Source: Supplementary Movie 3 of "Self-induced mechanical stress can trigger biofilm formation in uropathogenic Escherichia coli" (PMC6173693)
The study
The authors culture bacteria, mainly Escherichia coli (uropathogenic strain CFT073 and laboratory strain JM105), in small microfluidic chambers and study how confinement affects the colony. Chambers are 6 µm deep, 200 µm long and 50-200 µm wide. Shallow capillaries (0.65 µm deep) connect two opposite sides to flow-through channels supplying fresh medium. The roof is a thin, flexible PDMS membrane with another channel layer above it.

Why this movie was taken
It is a time-lapse of a colony in a chamber. It is a single greyscale panel, apparently phase contrast (40x objective), with no fluorescent marker. One chamber is seen whole and part of a neighbour at left. The comb-like rows above and below are probably the capillaries; the two long horizontal lines are probably edges of the overlying channel (neither is labelled). The strain is not stated for this movie. Chambers were generally imaged every 10 to 15 min; no clock is printed. Scale bar 40 µm.

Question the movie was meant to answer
How do the bacteria, and the chamber holding them, look and change over time?

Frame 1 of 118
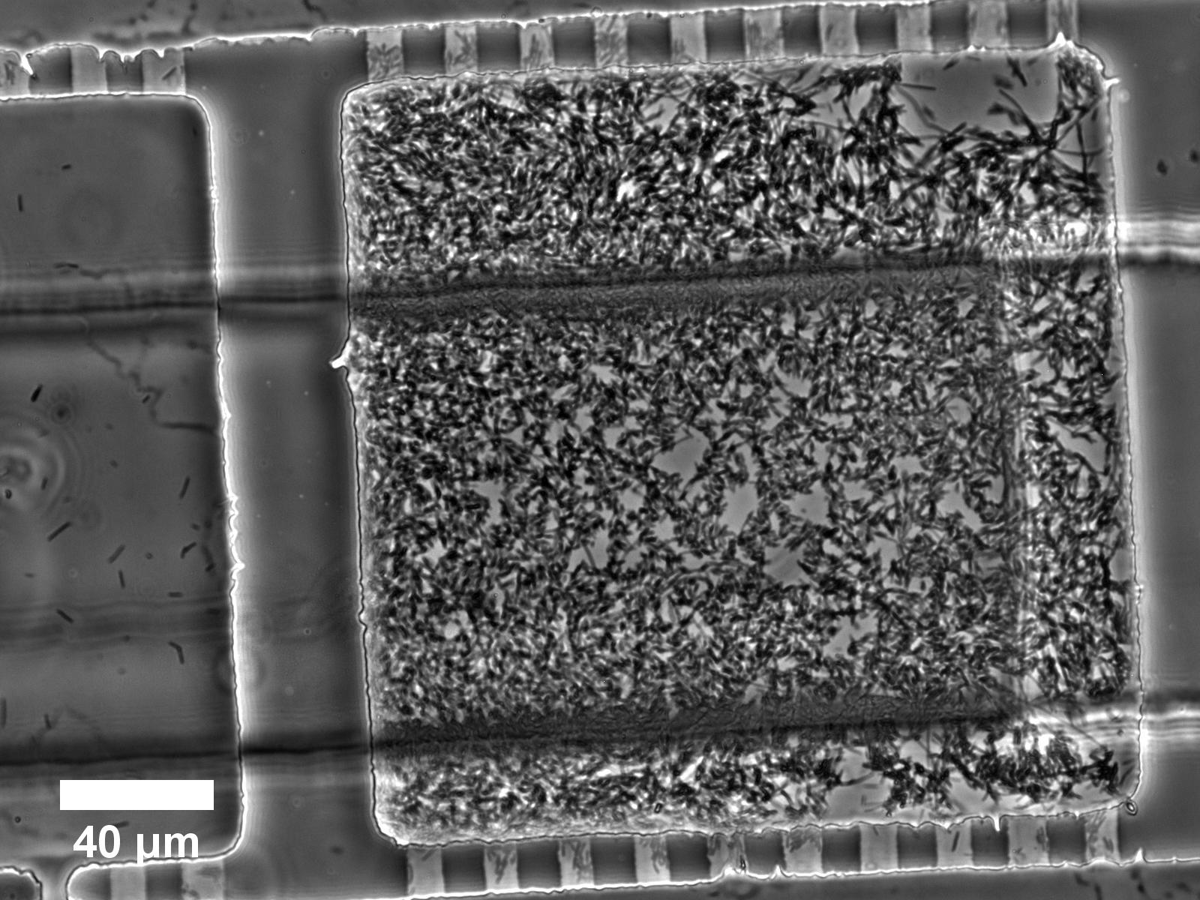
The system is a population of rod-shaped bacteria, probably E. coli, growing in a closed chamber about 200 µm on each side and only deep enough for a few layers of cells. Fresh medium enters through the shallow capillaries along two opposite sides. These are slightly thinner than a typical E. coli cell, so they should feed the colony while holding most of it back, although rod-like texture inside several suggests that some bacteria have squeezed in. Each fed cell elongates and divides, so the population grows roughly exponentially until space or nutrients run short. Cells that cannot leave must then push on each other, the walls and the thin elastic roof. The experiment asks how colony and chamber respond to that crowding.

Here the colony has spread through nearly the whole chamber but has not filled it. Cells overlap densely toward the left wall, while cell-free pockets remain in the middle and near the right-hand corners, so the bacteria still have room to expand sideways. Their orientations are largely disordered, with only small local patches of alignment. The neighbouring chamber holds just scattered single rods, perhaps because it was seeded with fewer cells. A single frame cannot show growth or pressure, but the walls look straight and undistorted.

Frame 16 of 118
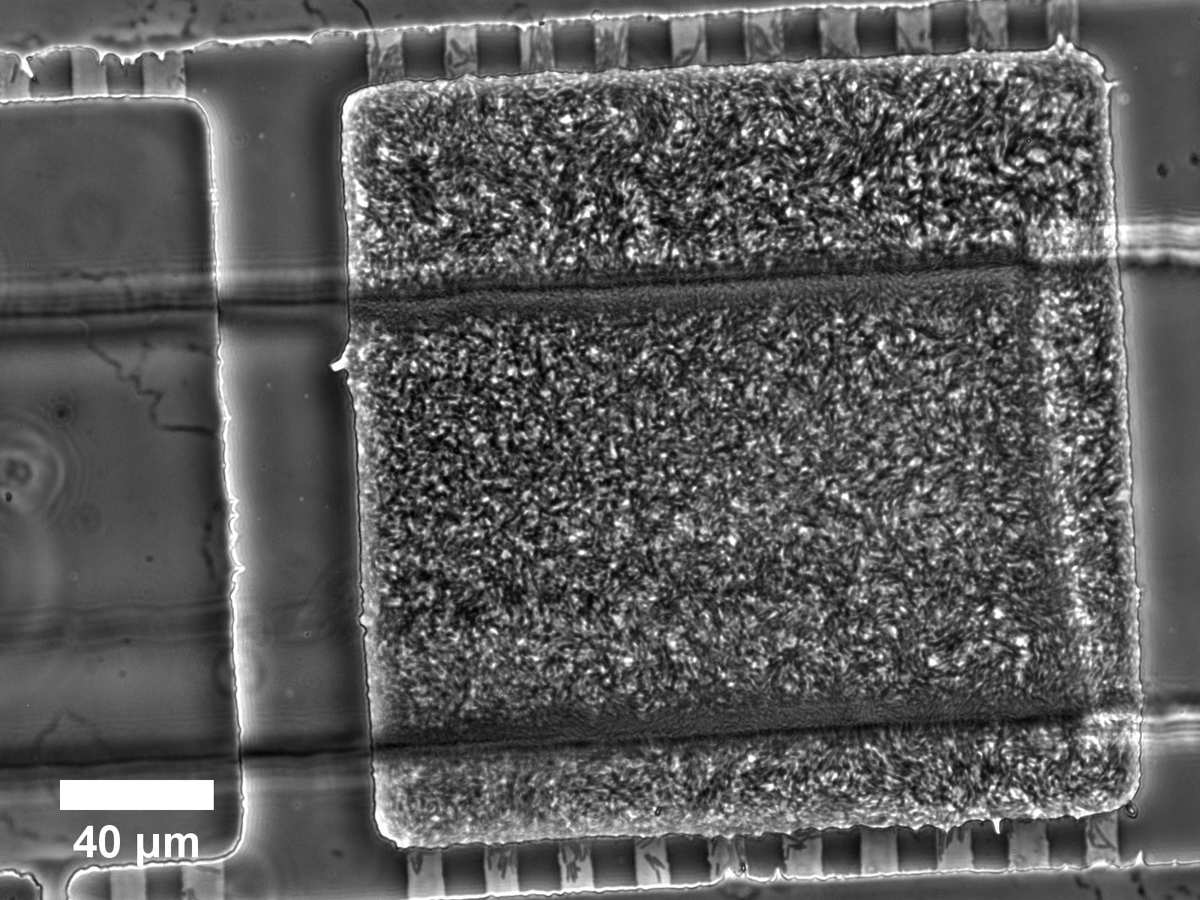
The colony has used up its free floor area and is now thickening within the chamber's depth. Growth and division, with neighbours pushing or swimming into open space, closed most gaps by frame 6 and essentially all by frame 9. That is about 1 to 2 h if frames are 10 to 15 min apart, but probably a minimum: cells shift about as much between frames 6 and 7, 11 and 12, or 15 and 17 as over two or three ordinary intervals, so some time may be unrecorded. From then on single rods become harder to follow and the texture grows finer and denser, as expected when new cells stack into overlapping layers. Short swirls of co-aligned rods appear, probably because crowded rods pack side by side, but no order spans the chamber.

The walls still look straight, so any pressure is not yet visibly deforming them. The shifting boundary near the right wall is probably a fluid front in the overlying channel, not a colony edge. The neighbouring chamber has lost nearly all its rods, so they were probably loosely held or swimming visitors rather than founders of a sparse colony, as I suggested earlier.

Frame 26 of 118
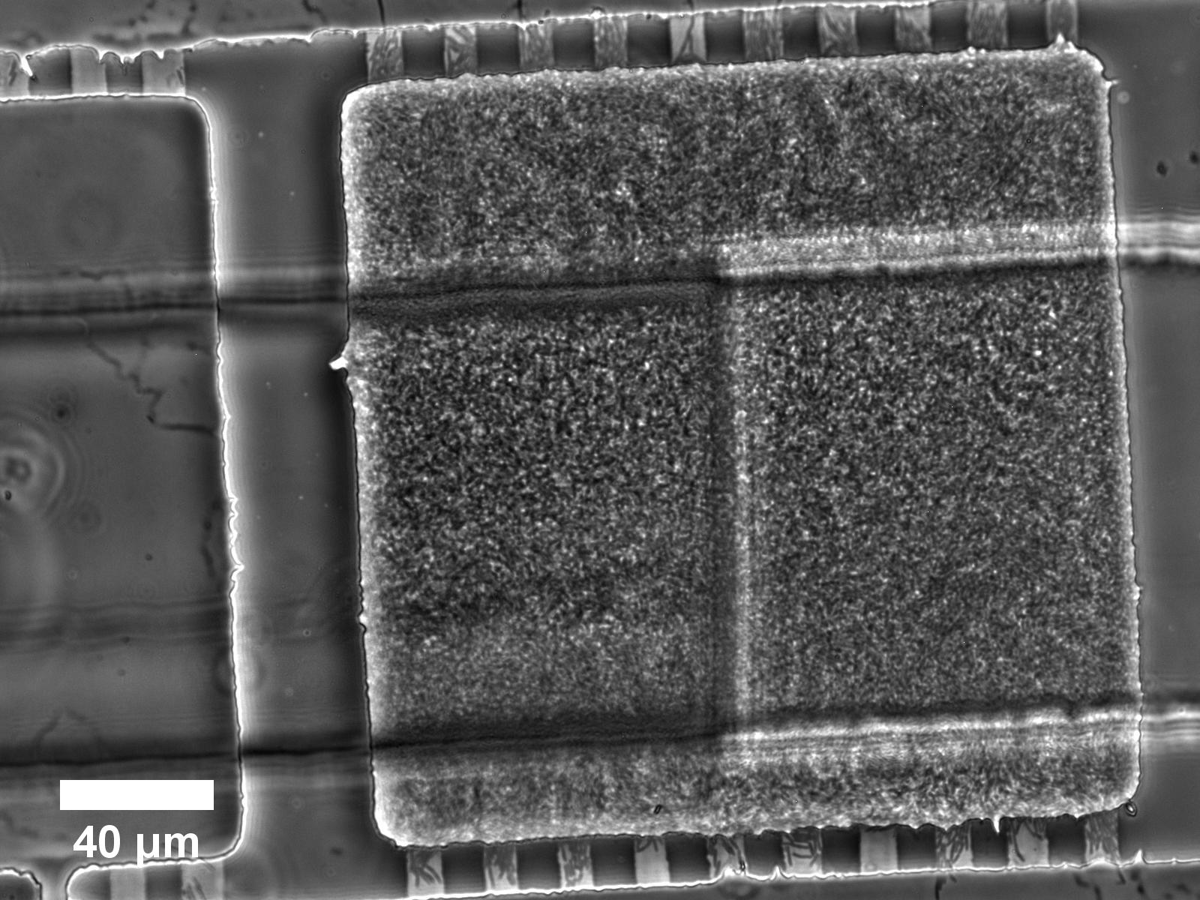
The colony is still packing into the chamber's depth and has now become a crowded, multilayered mass. The change is gradual at first and strongest toward the lower capillaries, while rods near the upper capillaries stay coarse and swirled through frame 21. Between frames 21 and 22 the texture becomes finer nearly everywhere, and by frame 26 individual rods can hardly be followed. That step probably spans a longer unrecorded interval rather than a sudden event, because the overhead front also jumps about 30 µm across it, several times its usual advance. Continued division into overlapping layers is the likeliest cause of the finer grain. Cells may also be shortening as crowding limits nutrients, or tilting upright, and this view cannot separate these. Simple defocus is unlikely because the walls lose little sharpness.

Several upper capillaries look more packed with rods, so some cells are probably being pushed into them or growing there. The chamber's outline has not measurably changed, although a rising roof would be hard to see from above. The front, now near mid-chamber, has fine-grained bacteria on both sides, supporting its reading as fluid in the overlying channel.

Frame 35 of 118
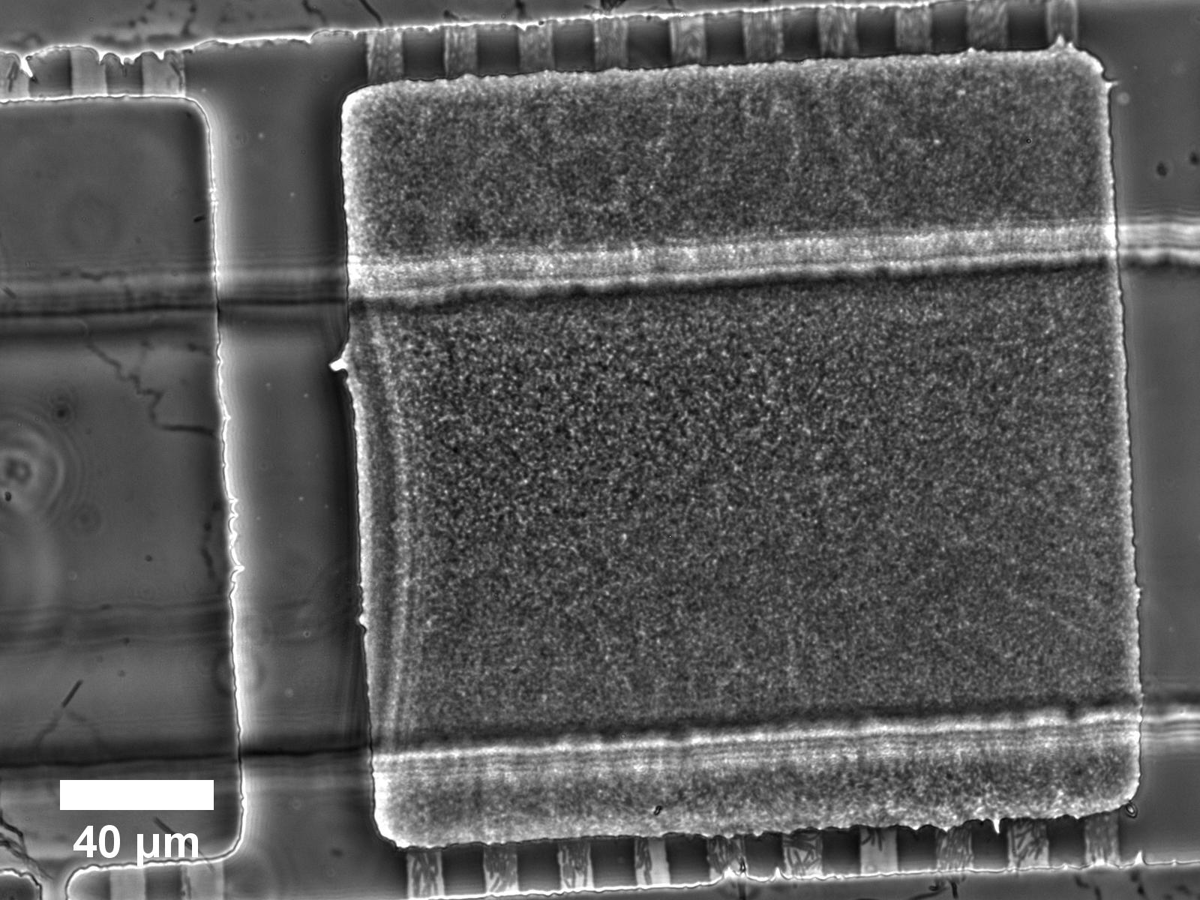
The colony keeps compacting within its fixed footprint, and the bacteria now form a nearly uniform mass. In the right half, which the overhead front had already passed by frame 26, the grain still becomes finer and fainter by frame 35, so the change is not just the front's effect. Coarser grain persists longest in the upper middle. Continued division into stacked layers probably explains this, though shorter or more upright cells remain possible.

Faint streaks fan toward the lower right wall from about frame 32. They may be rods aligned by collective pushing, or early strain in the roof or colony. The side walls remain straight, so no lateral deformation is visible. The front reaches the left wall, leaving bacteria on both sides undisturbed; it is probably liquid advancing in the overlying channel.

Next door, bacteria begin to settle. A small clump enters view at frame 29 beside a gap about 7 µm wide in that chamber's lower wall, and by frame 35 its linked rods trail into the gap. The gap, which seems deeper than the shallow capillaries, is probably a route by which cells from the flow channel seeded this chamber.

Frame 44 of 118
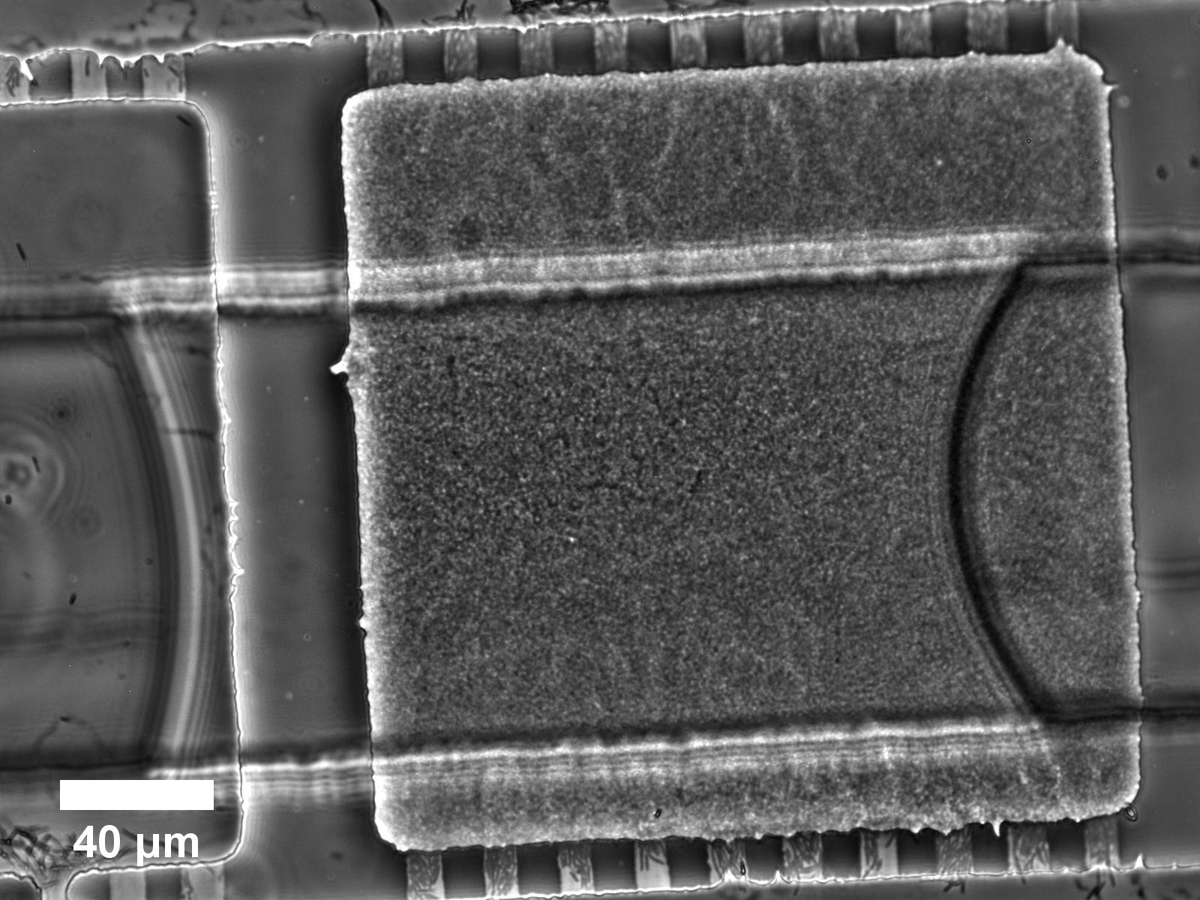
The colony keeps compacting without gaining floor area: the coarser grain that lingered in its upper middle becomes finer and fainter, leaving an almost even mass. Continued stacking of new cells remains the likeliest cause, though shorter or more upright rods would look similar.

New structure is appearing within this mass. Pale streaks run inward from the upper capillary side, strengthening from about frame 39, with fainter ones near the lower side. They may be lanes of rods aligned as pushing neighbours drive cells toward the capillary mouths, the only visible outlets, although roof strain could contribute.

Next door, the clump beside the wall gap has grown into a branched cluster of linked rods that fills that corner by frame 41. Some chains pass through the gap, so arrivals may add to division. Rough clumps, probably also bacteria, gather in the upper flow channel, but their source cannot be traced.

I should correct my description of one advancing liquid: a second front enters by frame 41 and channel-edge contrast reverts behind it, so a finite plug of liquid or gas is passing overhead. Bacteria beneath stay undisturbed and the side walls remain straight.

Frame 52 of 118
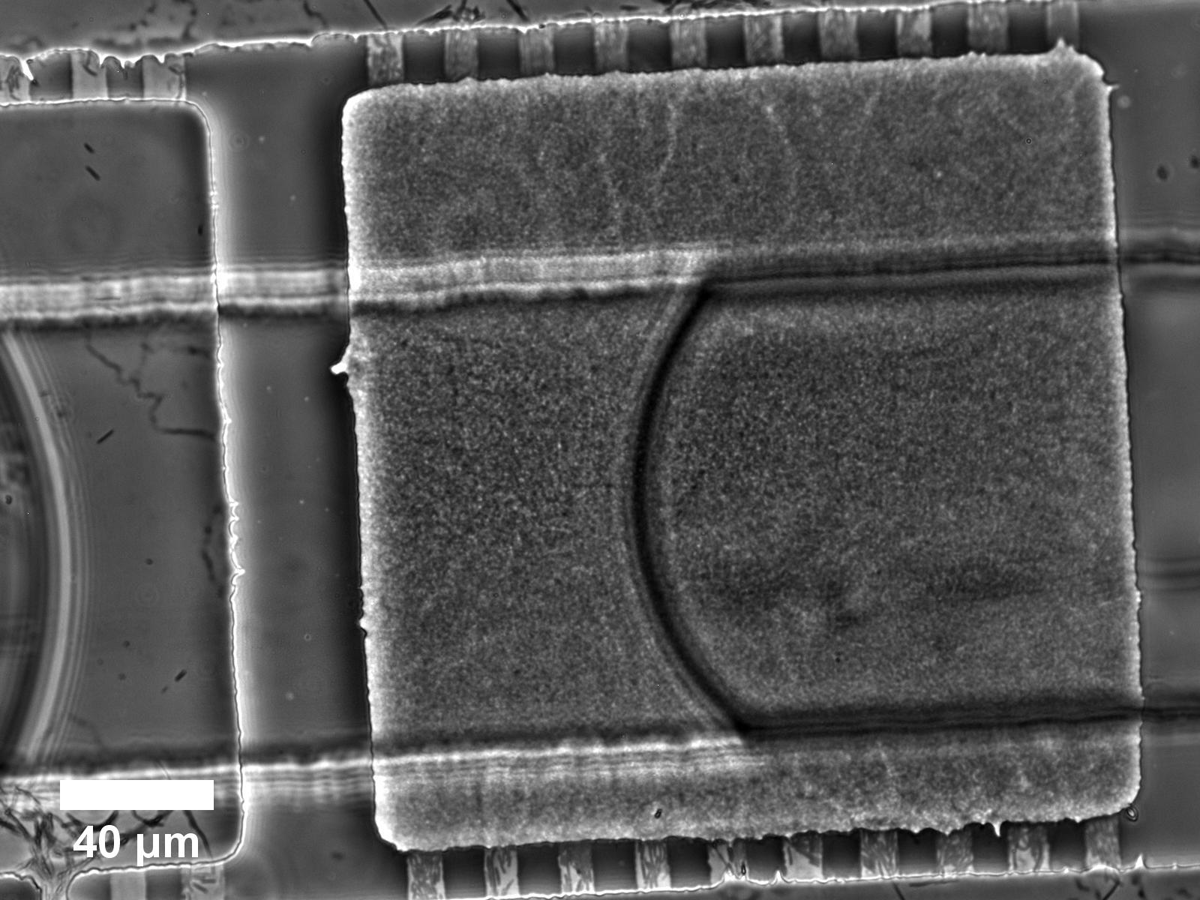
The colony keeps compacting within an unchanged footprint. Its grain becomes a little finer beside both capillary rows, outside the overlying channel, so the passing plug is not the cause. Stacking of new cells remains the likeliest explanation, although growth may be slowing as depth and nutrients run short.

The main pale streaks near the upper capillaries keep their places and stand out more clearly by frame 52. That persistence favours a stable arrangement, perhaps boundaries between groups of cells pushed toward different outlets, over passing swirls, but no cell movement along them can be followed.

Dark smudges emerge in the lower right of the colony as the second front clears that area. They belong to a band that crossed the lower colony and the cell-free floor next door before the plug arrived, so they are probably a feature of the overlying channel or roof, not cell loss. The side walls remain straight.

Next door, the cluster beside the wall gap sends chains of linked rods along the strip next to the lower wall, reaching toward the near corner by frame 52. Single rods elsewhere still come and go. Division, arrivals through the gap and rearrangement could all contribute.

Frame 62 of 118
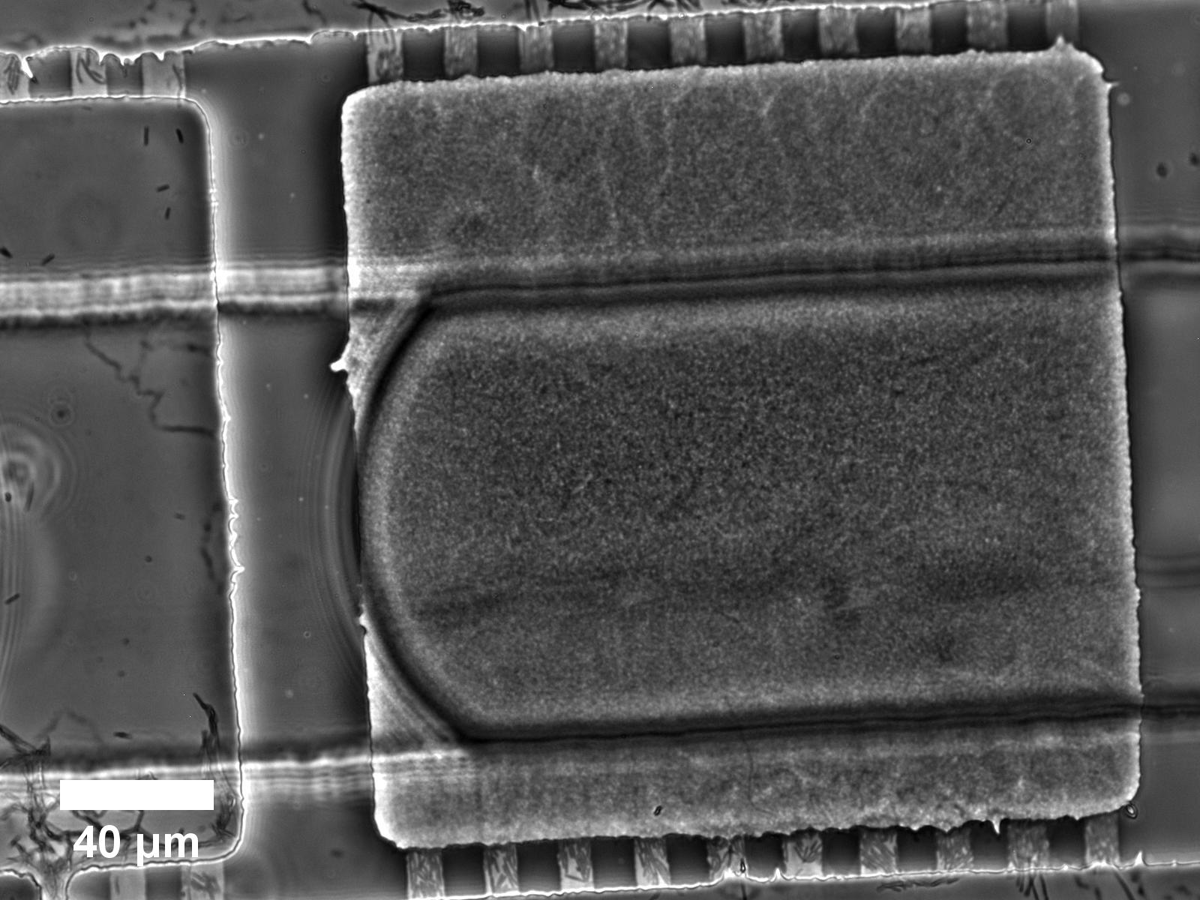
The colony has reached a slowly changing, packed state: its footprint is unchanged and the grain in the strips beside both capillary rows becomes only slightly smoother. Cells are probably still being added, but little room remains; this view cannot tell slower growth from growth offset by escape. Several pale streaks keep their places near the upper capillaries while others fade or appear, so the packing there is slowly rearranging rather than fixed.

The dark band in the lower colony is uncovered progressively leftward behind the second front, as expected of an existing feature in the overlying channel. A faint dark patch near the upper left, outside that channel, has hardly changed since about frame 35. It may reflect local packing, roof height or something out of focus, and nothing shows lysis.

Next door, the linked bacteria now occupy much of the strip beside the lower wall and start to spread beneath the overlying channel: a chain reaches in along the near wall at frame 57, and a short tuft stands there by frame 62. This is a colony taking hold, though growth is not separable from arrival through the wall gap. Clumps in the upper flow channel also thicken. The side walls remain straight.

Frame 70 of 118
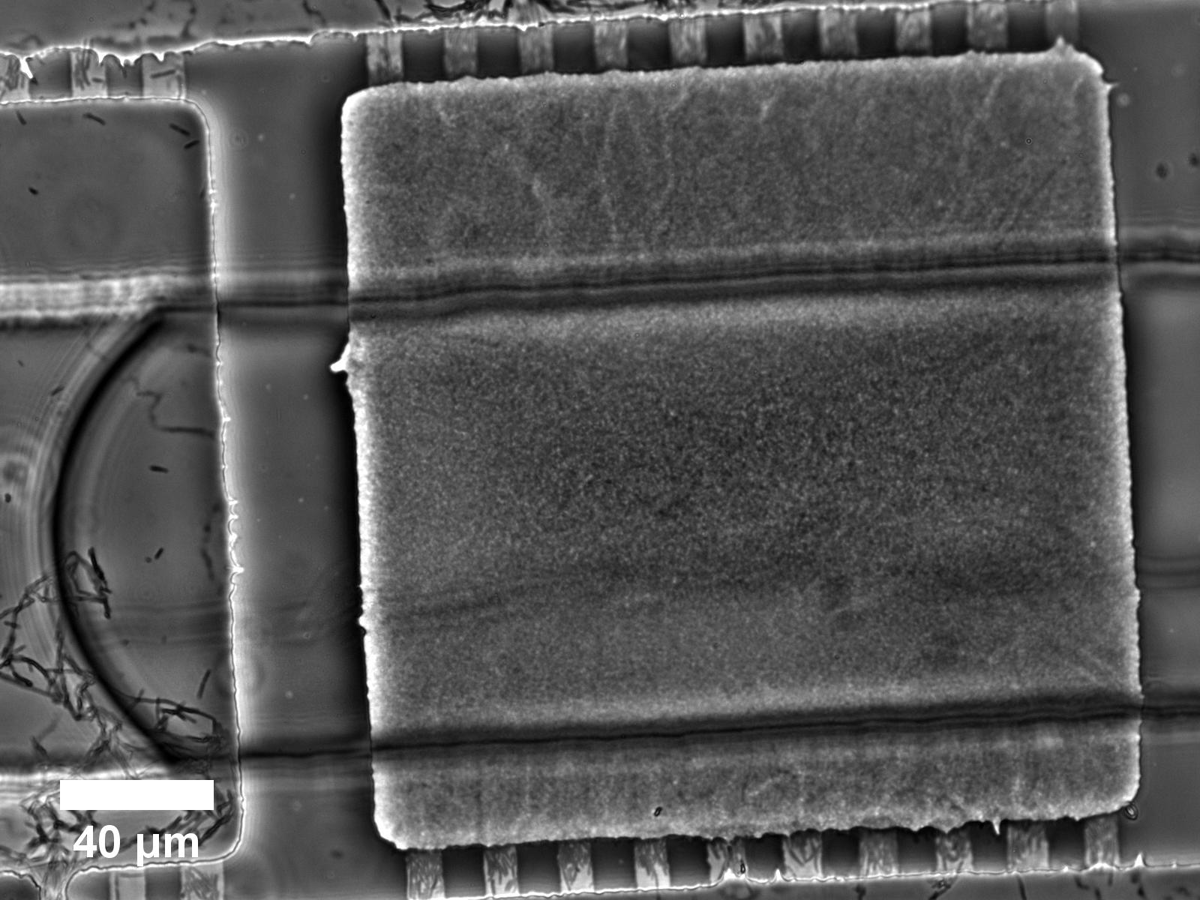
The linked bacteria next door now push out of the strip beside the lower wall into the open floor under the overlying channel. A tuft lengthens along the near wall to frame 65, swings down across the floor by frame 66, and at frame 67 an open network standing about 50 µm tall is suddenly there. Rod coverage in that region rises nearly fourfold in that one interval, far too fast for division, so an already linked raft probably swung or was pushed in from the crowded strip below or from beyond the view. Parts then shift or thin by frame 70, so the network is flexible and loosely anchored. Surface adhesins could hold the cells together, as in other E. coli, but incomplete separation after division is possible. Single rods still come and go.

The packed colony keeps its footprint and straight walls, but a smooth, brighter zone is starting beside its left wall and, more faintly, along the overlying channel's edges, once the front has moved off. Uneven packing or slight bowing of the roof could cause it. The lower dark band continues faintly across the cell-free wall between chambers, so it belongs mainly to the overlying channel or roof, not to the bacteria.

